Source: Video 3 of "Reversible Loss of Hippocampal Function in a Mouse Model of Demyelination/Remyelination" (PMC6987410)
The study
The authors feed mice cuprizone, a copper chelator that damages oligodendrocytes and causes demyelination, then return them to normal diet. They record hippocampal neurons in slices and, over about 100 days, by two-photon calcium imaging in living mice through an implanted window.

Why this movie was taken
It is one of a series of recordings of spontaneous activity in the same animal at different times. It shows the CA1 region of mouse 1 (male, Thy1-jRGECO1a line GP8.31) after 53 days of 0.3% cuprizone, the last day of that diet. The mouse is lightly anaesthetised. Projection neurons express the calcium indicator jRGECO1a (shown in grey, brighter when calcium rises; signal mainly in the cytosol, much weaker in the nucleus). Single panel, one field of view; the printed clock runs from 0.20 to 199.73 s. Acquired at 30 Hz; the file has about 500 distinct images. No scale bar is visible.

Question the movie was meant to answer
What spontaneous calcium activity do CA1 neurons show at this time point, in how many cells and how often?

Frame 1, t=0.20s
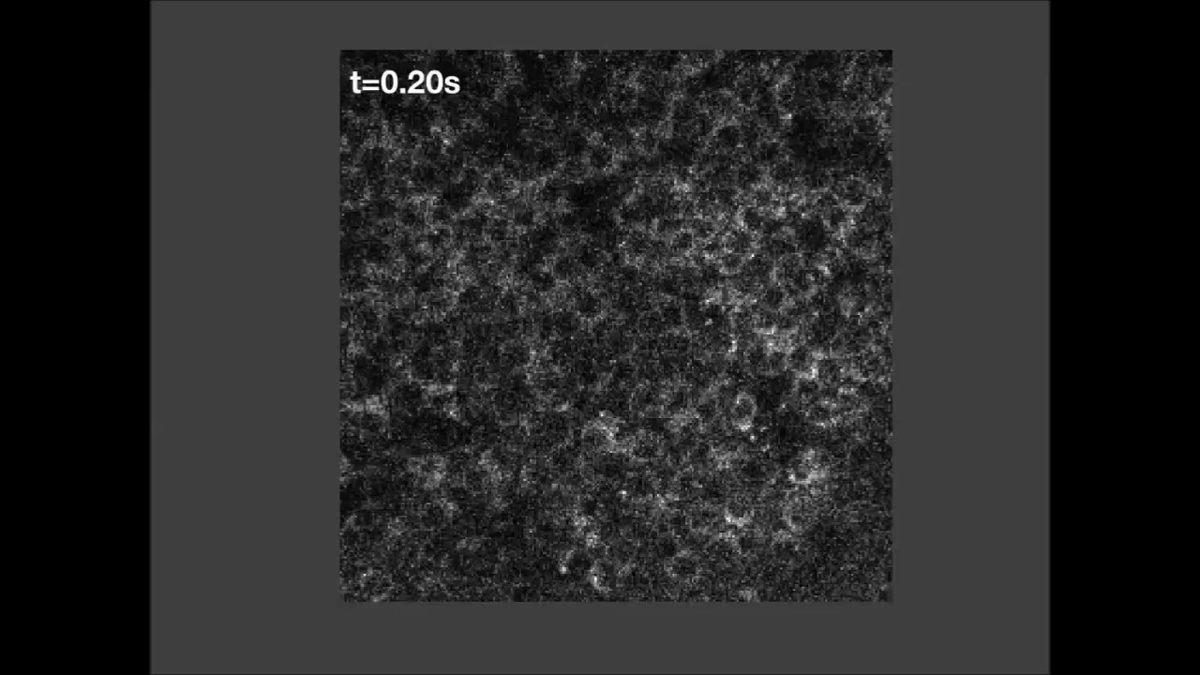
The pyramidal cell layer of hippocampal CA1 is a tightly packed sheet of excitatory projection neurons, which fire sparsely and often in short bursts when input from CA3 and entorhinal cortex outweighs inhibition from local interneurons. Each spike opens voltage-gated calcium channels, and the calcium entering the soma binds jRGECO1a and brightens it. In visual cortex of this same mouse line the signal halves in about 0.14 s after a response, faster than with viral expression (PMC6181368), so bursts show far better than single spikes. Oligodendrocytes are unlabelled here, but they myelinate the axons of these neurons and of many inhibitory interneurons, and also support them metabolically. After 53 days of cuprizone that support is probably badly depleted, though this movie cannot show myelin. The recording asks how many neurons still activate spontaneously, and how often, under light anaesthesia, which itself reduces spiking and decorrelates CA1 ensembles (PMC8016109).

At the start most neurons appear to be near resting calcium: their somata form dim cytosolic rings around dark, indicator-poor nuclei, and none stands out with a strongly filled soma. One complete ring and a few brighter patches on one side of the field could be cells with more indicator, better focus or modestly raised calcium; only change over time can separate these.

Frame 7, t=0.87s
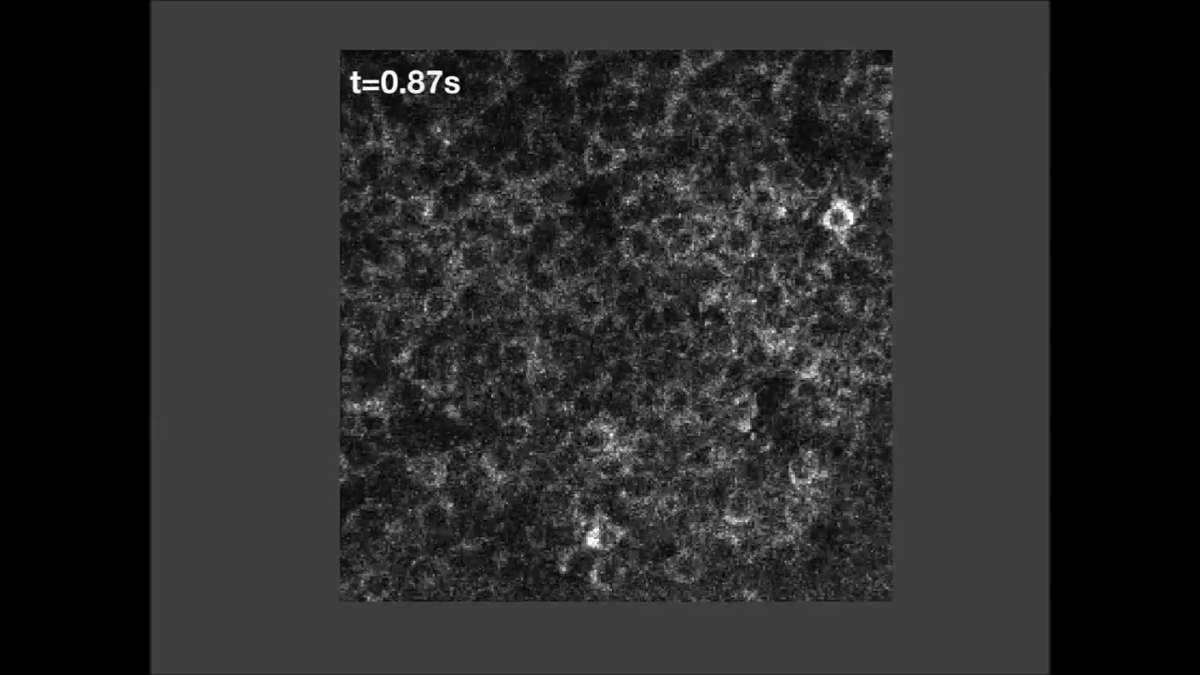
Two widely separated CA1 neurons have now activated out of a mostly quiet sheet. One soma near the edge of the field was barely distinguishable at the start, formed a faint ring by about 0.5 s and is now a bright cytosolic ring around a still-dark nucleus. This is what a calcium transient looks like with this indicator, probably from a short burst of spikes opening somatic calcium channels. A compact patch elsewhere also brightens after 0.5 s; it is probably part of a second active soma, though it shows no clear ring. A small spot on the far side lights up at about 0.5 s and is already fading, perhaps a process or the edge of a third cell.

Their immediate neighbours stay dim, so this is sparse, single-cell firing rather than a wave or population burst. So few cells within one short window cannot show whether they share an input.

The complete ring noted earlier looks broken up, but its average signal is unchanged from the start. Its calcium therefore did not measurably fall; these opening images are simply grainy.

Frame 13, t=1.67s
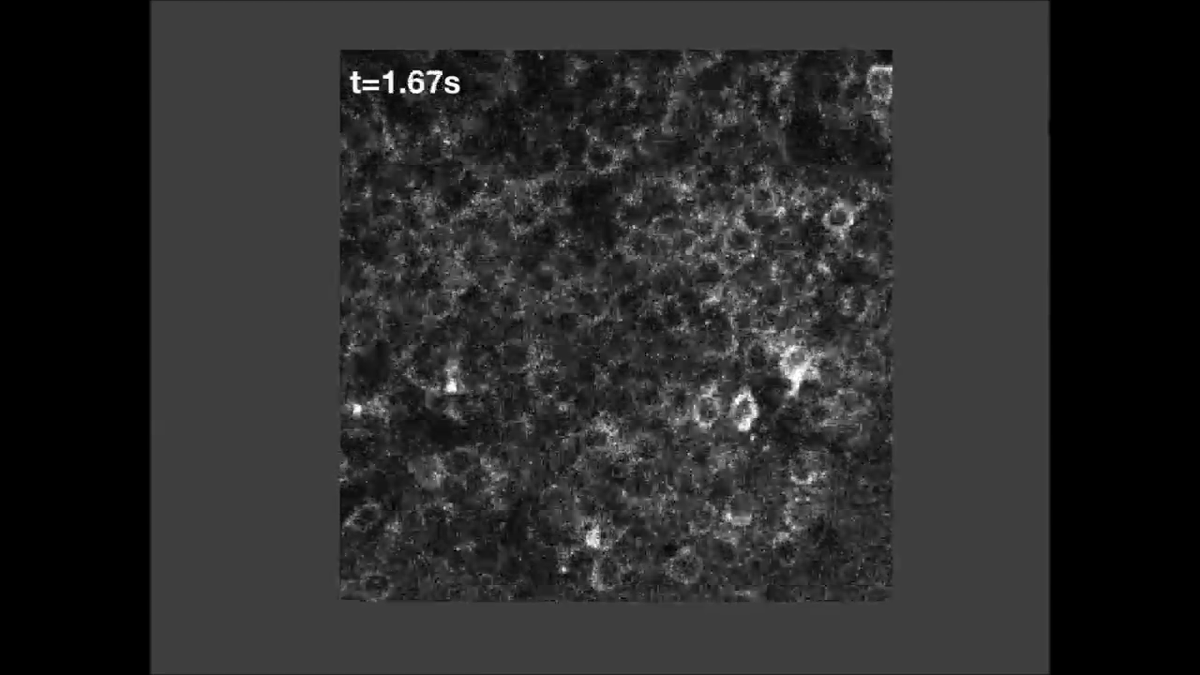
More CA1 neurons have become active one after another, while the first is already clearing its calcium. The edge soma that lit up earlier dims steadily to a weak ring over about 0.8 s. This fits a short burst followed by calcium extrusion and buffering. The decay outlasts the indicator's own off-rate reported for this line (PMC6181368), so calcium probably stayed raised, or a few more spikes followed, although that rate was measured in another brain area.

Meanwhile three nearby somata beside a dark gap, possibly a blood vessel, brighten in sequence. One is bright by 1.27 s and stays so, while a second, with a tapering process that is probably a proximal dendrite, and a fainter third follow by 1.67 s. A corner soma also forms a ring by 1.27 s. Their staggered onsets, with dim cells between them, argue against a single synchronous discharge, although shared input to the local trio remains possible.

Two small bright spots on the opposite side could be dendrites or partly focused somata, so they cannot yet be counted as cells. The earlier compact patch persists, perhaps through repeated firing or high resting signal.

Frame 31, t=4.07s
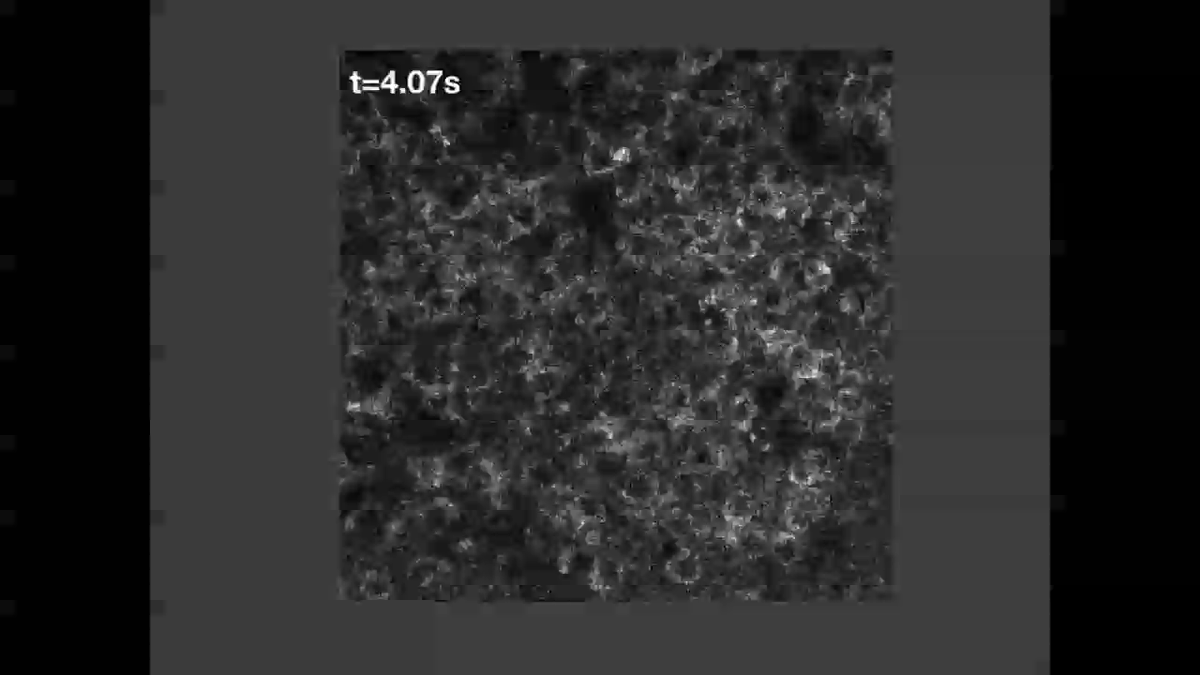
The active CA1 neurons are returning toward resting calcium, and few others replace them, so the sheet enters a near-quiet spell. This fits a brief cluster of bursts ending, after which pumps and exchangers clear the calcium.

The trio beside the dark gap does not decay together. The faint third soma is lost by about 2.5 s and the cell with the tapering process fades over roughly a second. The bright ring loses more than half its signal between 1.67 and 2.07 s and then trails off, whereas a compact spot at one pole of it lingers, rises slightly again near 2.9 s and is gone by about 3.7 s. Signal at the pole therefore does not simply follow the ring, so the spot may be a separate process or cell touching that soma. The corner soma fades within the first half second.

The compact patch fades too, which argues against the high resting signal suggested earlier and favours a transient. By 4.07 s a small spot brightens elsewhere, perhaps a new soma or dendrite.

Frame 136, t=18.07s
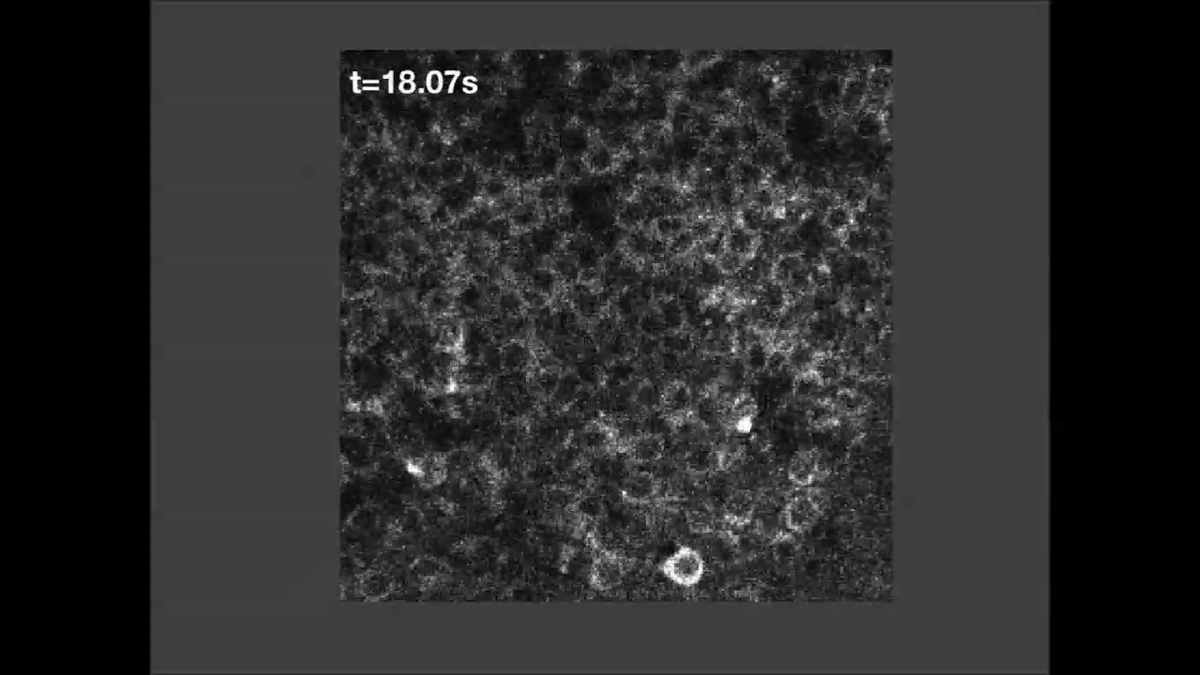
CA1 fires a few scattered cells, falls quiet for about five seconds, then recruits several widely separated neurons within about a second. By 5.67 s the edge soma that opened the movie is active again and an irregular patch brightens. At 6.87 s a full ring lights up beside that patch, so two touching cells fired in succession rather than one. A soma cut by the field edge follows near 9.5 s.

From about 10 to 14.5 s no cell stands out; a compact patch and a small spot then fire singly near 15 s. A corner soma is bright by 17.27 s. By 18.07 s a soma that had persisted as a dim ring becomes a bright ring around a dark nucleus, so its calcium has risen in the cytosol. Two compact spots and a short streak, probably dendrites or partly focused somata, are bright elsewhere. The spot beside the dark gap was also bright at 6.5 s, about 0.8 s before the soma it touches formed a weak ring, so the two again differ in timing.

The overlap near 18 s could reflect shared input, such as a hippocampal population event, or chance. Most neighbours remain dim. The spot seen at 4.07 s is gone by 6.5 s.

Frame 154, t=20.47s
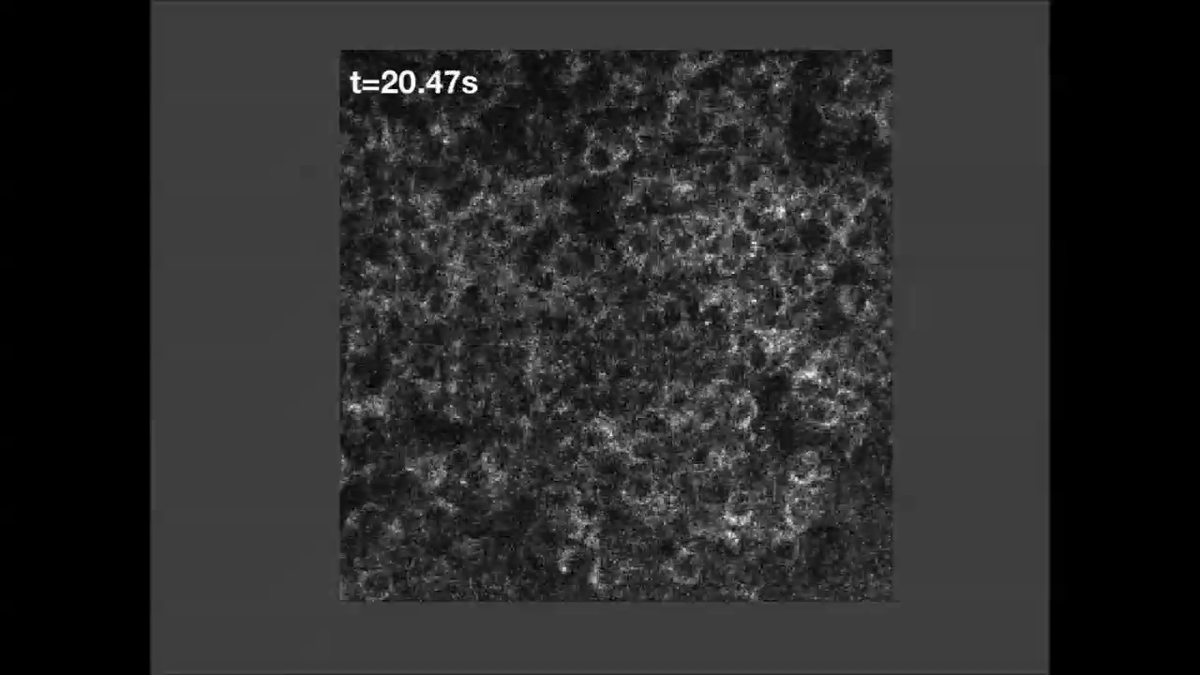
The group of CA1 neurons active at 18 s proves to be a loose, staggered cluster, and by 20.47 s the sheet is nearly quiet again. The bright ring falls to a weak one within about 0.8 s, much like the first edge soma, so calcium clearance outpaces any further firing. As it fades, other cells activate: a soma across the dark gap and an elongated cell near the far edge by 18.47 s, then a cup-shaped soma by 19.27 s, which decays to a lingering arc.

Onsets spread over at least 1.2 s make one shared discharge unlikely, since hippocampal sharp-wave ripples typically last only about 0.1 s (PMC3704508). Repeated population events, a slow anaesthesia-related rise in excitability, or chance all remain possible.

The compact spot beside the gap fades by 19.3 s, while the soma it touches keeps a faint, nearly constant ring. The spot rose and fell without that ring following, so it may be a process or part of another cell rather than the soma's own pole.

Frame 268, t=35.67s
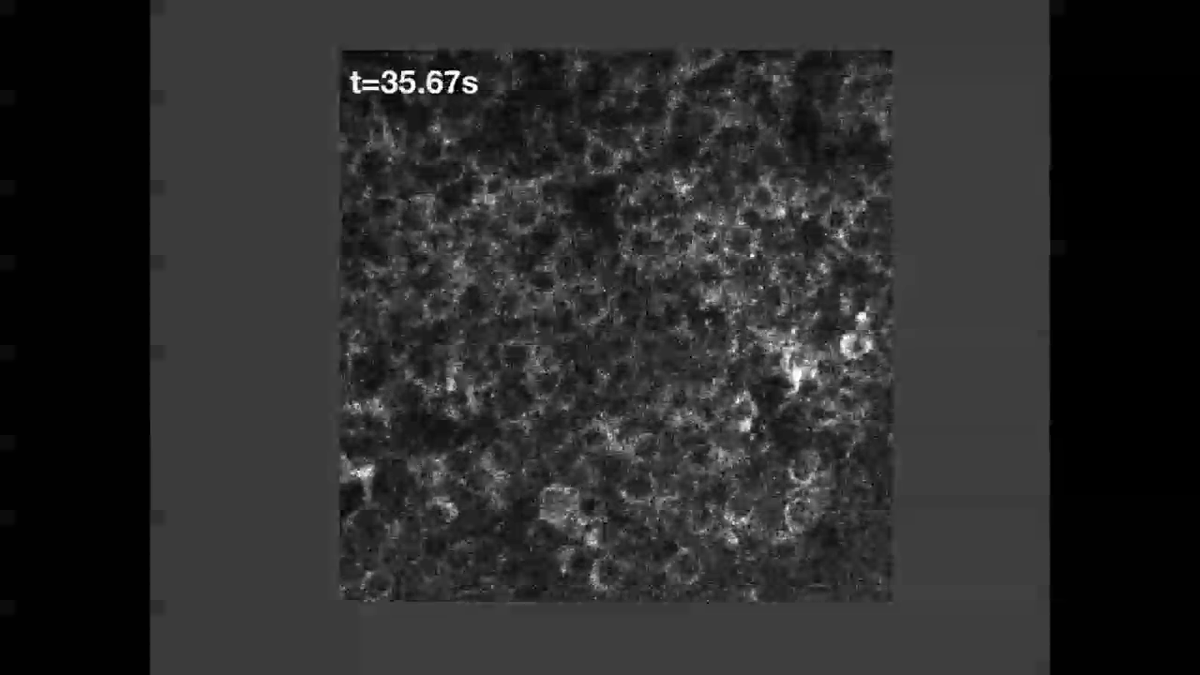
CA1 alternates between near-quiet and brief activity in a few neurons, and several participants return. Between about 20 and 26 s little happens, except that the spot beside the gap brightens at 22.9 s and the soma it touches forms a clear ring at 23.67 s as the spot dims. Their peaks are thus about 0.8 s apart.

From 26.9 to 29.7 s a loose cluster passes from cell to cell. A broad, filled soma and the cell with the tapering process come first, and the irregular patch is strong at 27.3 s. The bottom ring active at 18 s follows at 27.67 s, then a corner soma, a cap-shaped soma and finally, at 29.27 s, the compact patch from the opening seconds. By 30.5 s these have faded, consistent with calcium clearance after short bursts.

At 35.67 s the tapering cell is bright again, joined by a small ring-shaped soma, an edge structure and the broad, filled soma, while the bottom ring stays dim. Repeated activation suggests a few excitable or strongly driven cells against a mostly silent population; shared input reaching changing subsets is possible. The filled soma probably lies with its cytoplasm, not its nucleus, in focus, though indicator inside the nucleus would look similar.

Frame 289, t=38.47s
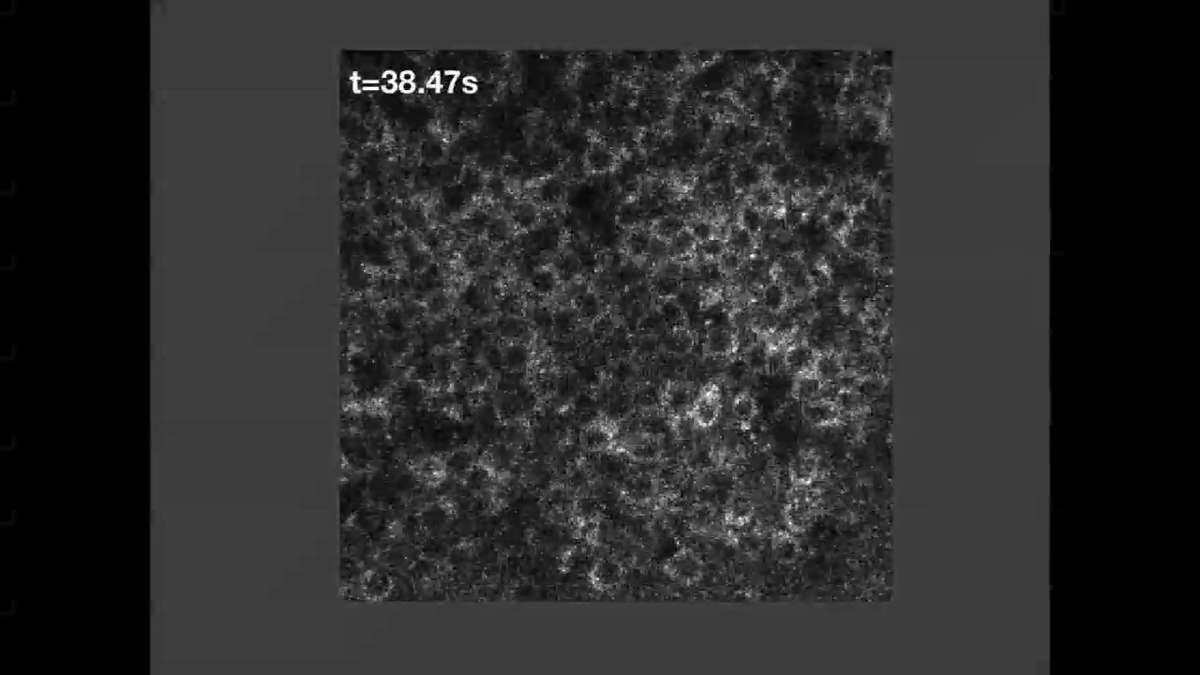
The loose cluster of CA1 activity continues with a second set of neurons, then subsides within about a second and a half. As the small ring-shaped soma and tapering cell fade by 36.07 s, a compact cell and a pair of short processes or partly focused somata brighten elsewhere. The soma beside the dark gap becomes a complete ring around a dark nucleus and is brightest at 36.87 s, while the spot touching it peaks about 0.8 s earlier. They overlap here without rising and falling as one. This handover between cells again fits staggered bursts more than one shared discharge, although common slow drive could still recruit them.

The broad, filled soma peaks at 36.07 s and is lost by 37.27 s, so its signal is a calcium transient, not permanent indicator filling. Most others fade similarly as calcium is cleared.

After about a second of near-quiet, a ring appears at 38.47 s in a soma close to the now-dim gap cell, the same one that was the faint third member of the trio near 1.7 s. It probably fired separately, since its neighbours do not brighten with it.

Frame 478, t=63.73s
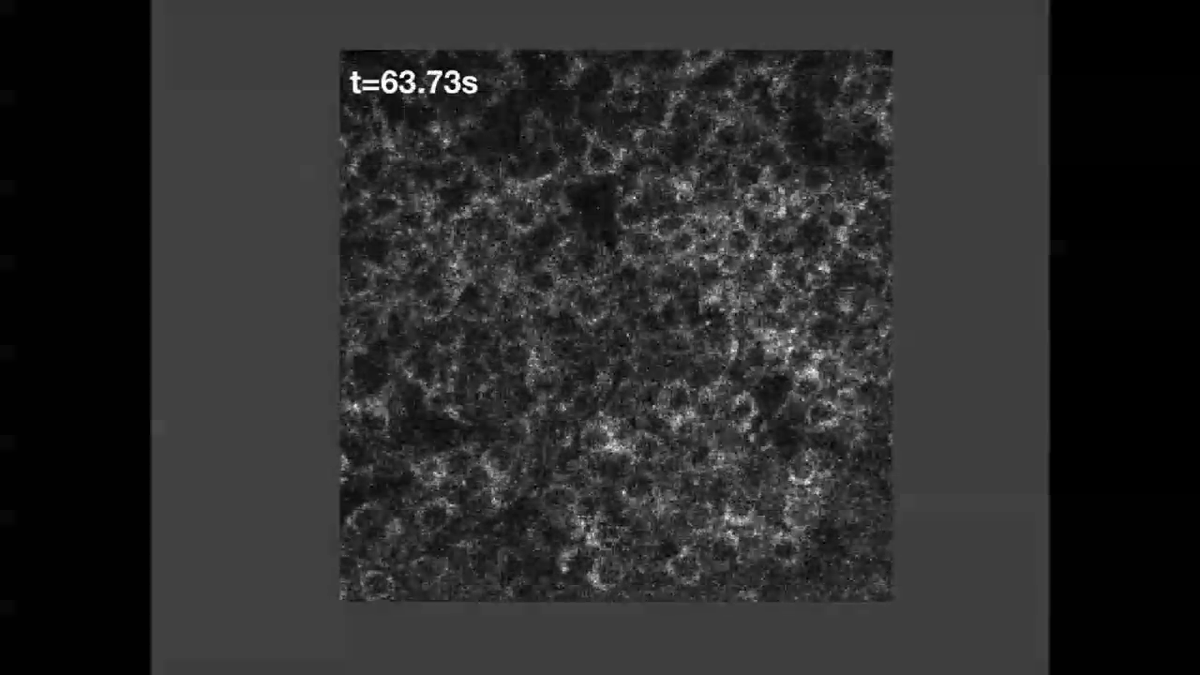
CA1 fires small, scattered events, then a stronger loose cluster, before the sheet returns to rest. The ring active at 38.47 s has faded by 42.87 s. A compact spot near the far edge is strong at 43.67 s, and weaker patches follow to about 45 s. At 50.87 s one soma fills brightly around a small dark nucleus, and the compact spot first seen at 4.07 s lights up again far from it, so that spot is a repeatedly active structure.

From 53.7 to 57 s the bottom ring fires first, then the soma beside the dark gap, bright throughout its tapered cytosol by 54.13 s, and a cell cut by the field edge. A crescent-shaped soma and the opening compact patch follow by 56.13 s. During the gap soma's strongest signal the spot touching it stays at baseline; the spot brightens only from 55.3 to 57 s, after the soma has passed its peak. The spot is therefore probably a separate structure, such as a neighbouring cell or process.

The gap soma's return, about 17 s after its last clear ring, shows a repeatedly active cell, either intrinsically excitable or favoured by its inputs. The irregular patch is strong at 61.3 s and another soma at 62.1 s, and by 63.73 s all are dim.

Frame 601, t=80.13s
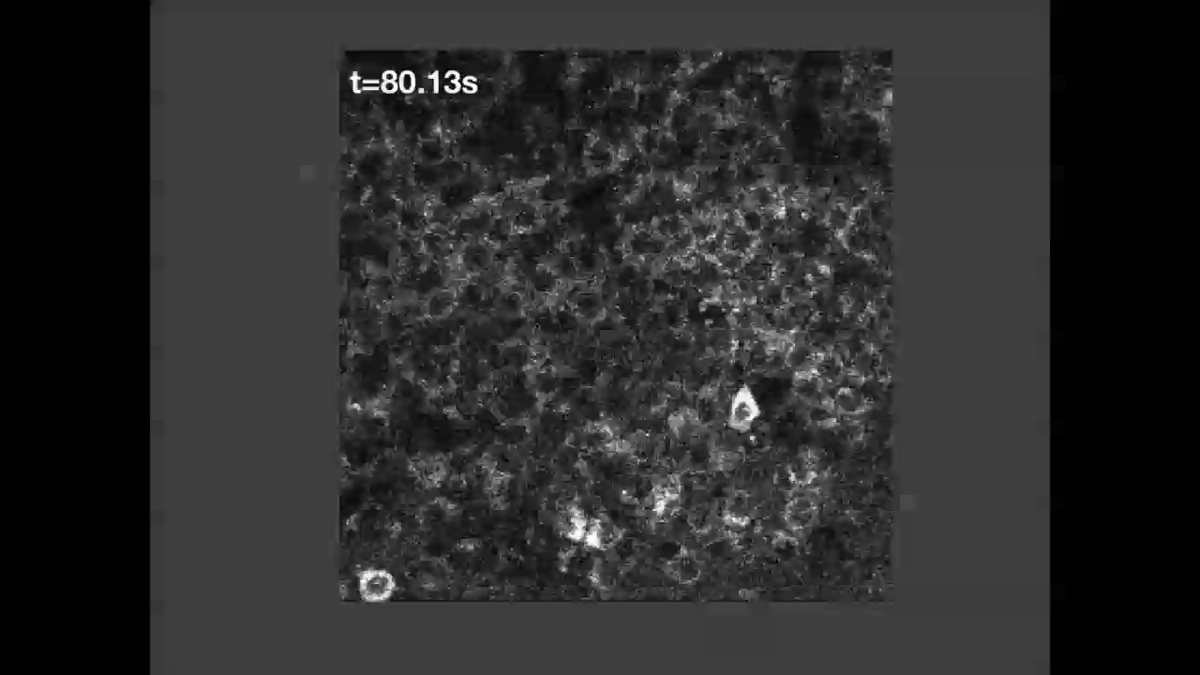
CA1 passes through a loose cluster, a quieter spell and then a second cluster, with partly different neurons carrying each. At 64.93 s the bottom ring is strong again. By 65.73 s a soma at the opposite edge and the structure below it are bright, and at 66.53 s a soma near the dark gap is bright, most strongly in a cap at one pole, while two others form weaker rings. By 69.33 s the strong signals are gone, consistent with calcium clearance after bursts. A few compact patches brighten between 71 and 72 s and subside by 74.53 s.

The spot beside the gap soma is strong at 76.53 s while the soma itself stays dim. At 80.13 s the reverse holds: the soma is bright throughout a tapered body around a darker nucleus, and the spot is dark. The two therefore fire independently, and the soma is the repeatedly active gap cell. A corner soma that had stayed a dim ring and two touching patches are already bright at 79.73 s, one of them also active at 77.33 s. So the corner cell was quiet rather than lacking indicator. Onsets within about 0.8 s in distant cells could reflect common input, but most neighbours stay dim.

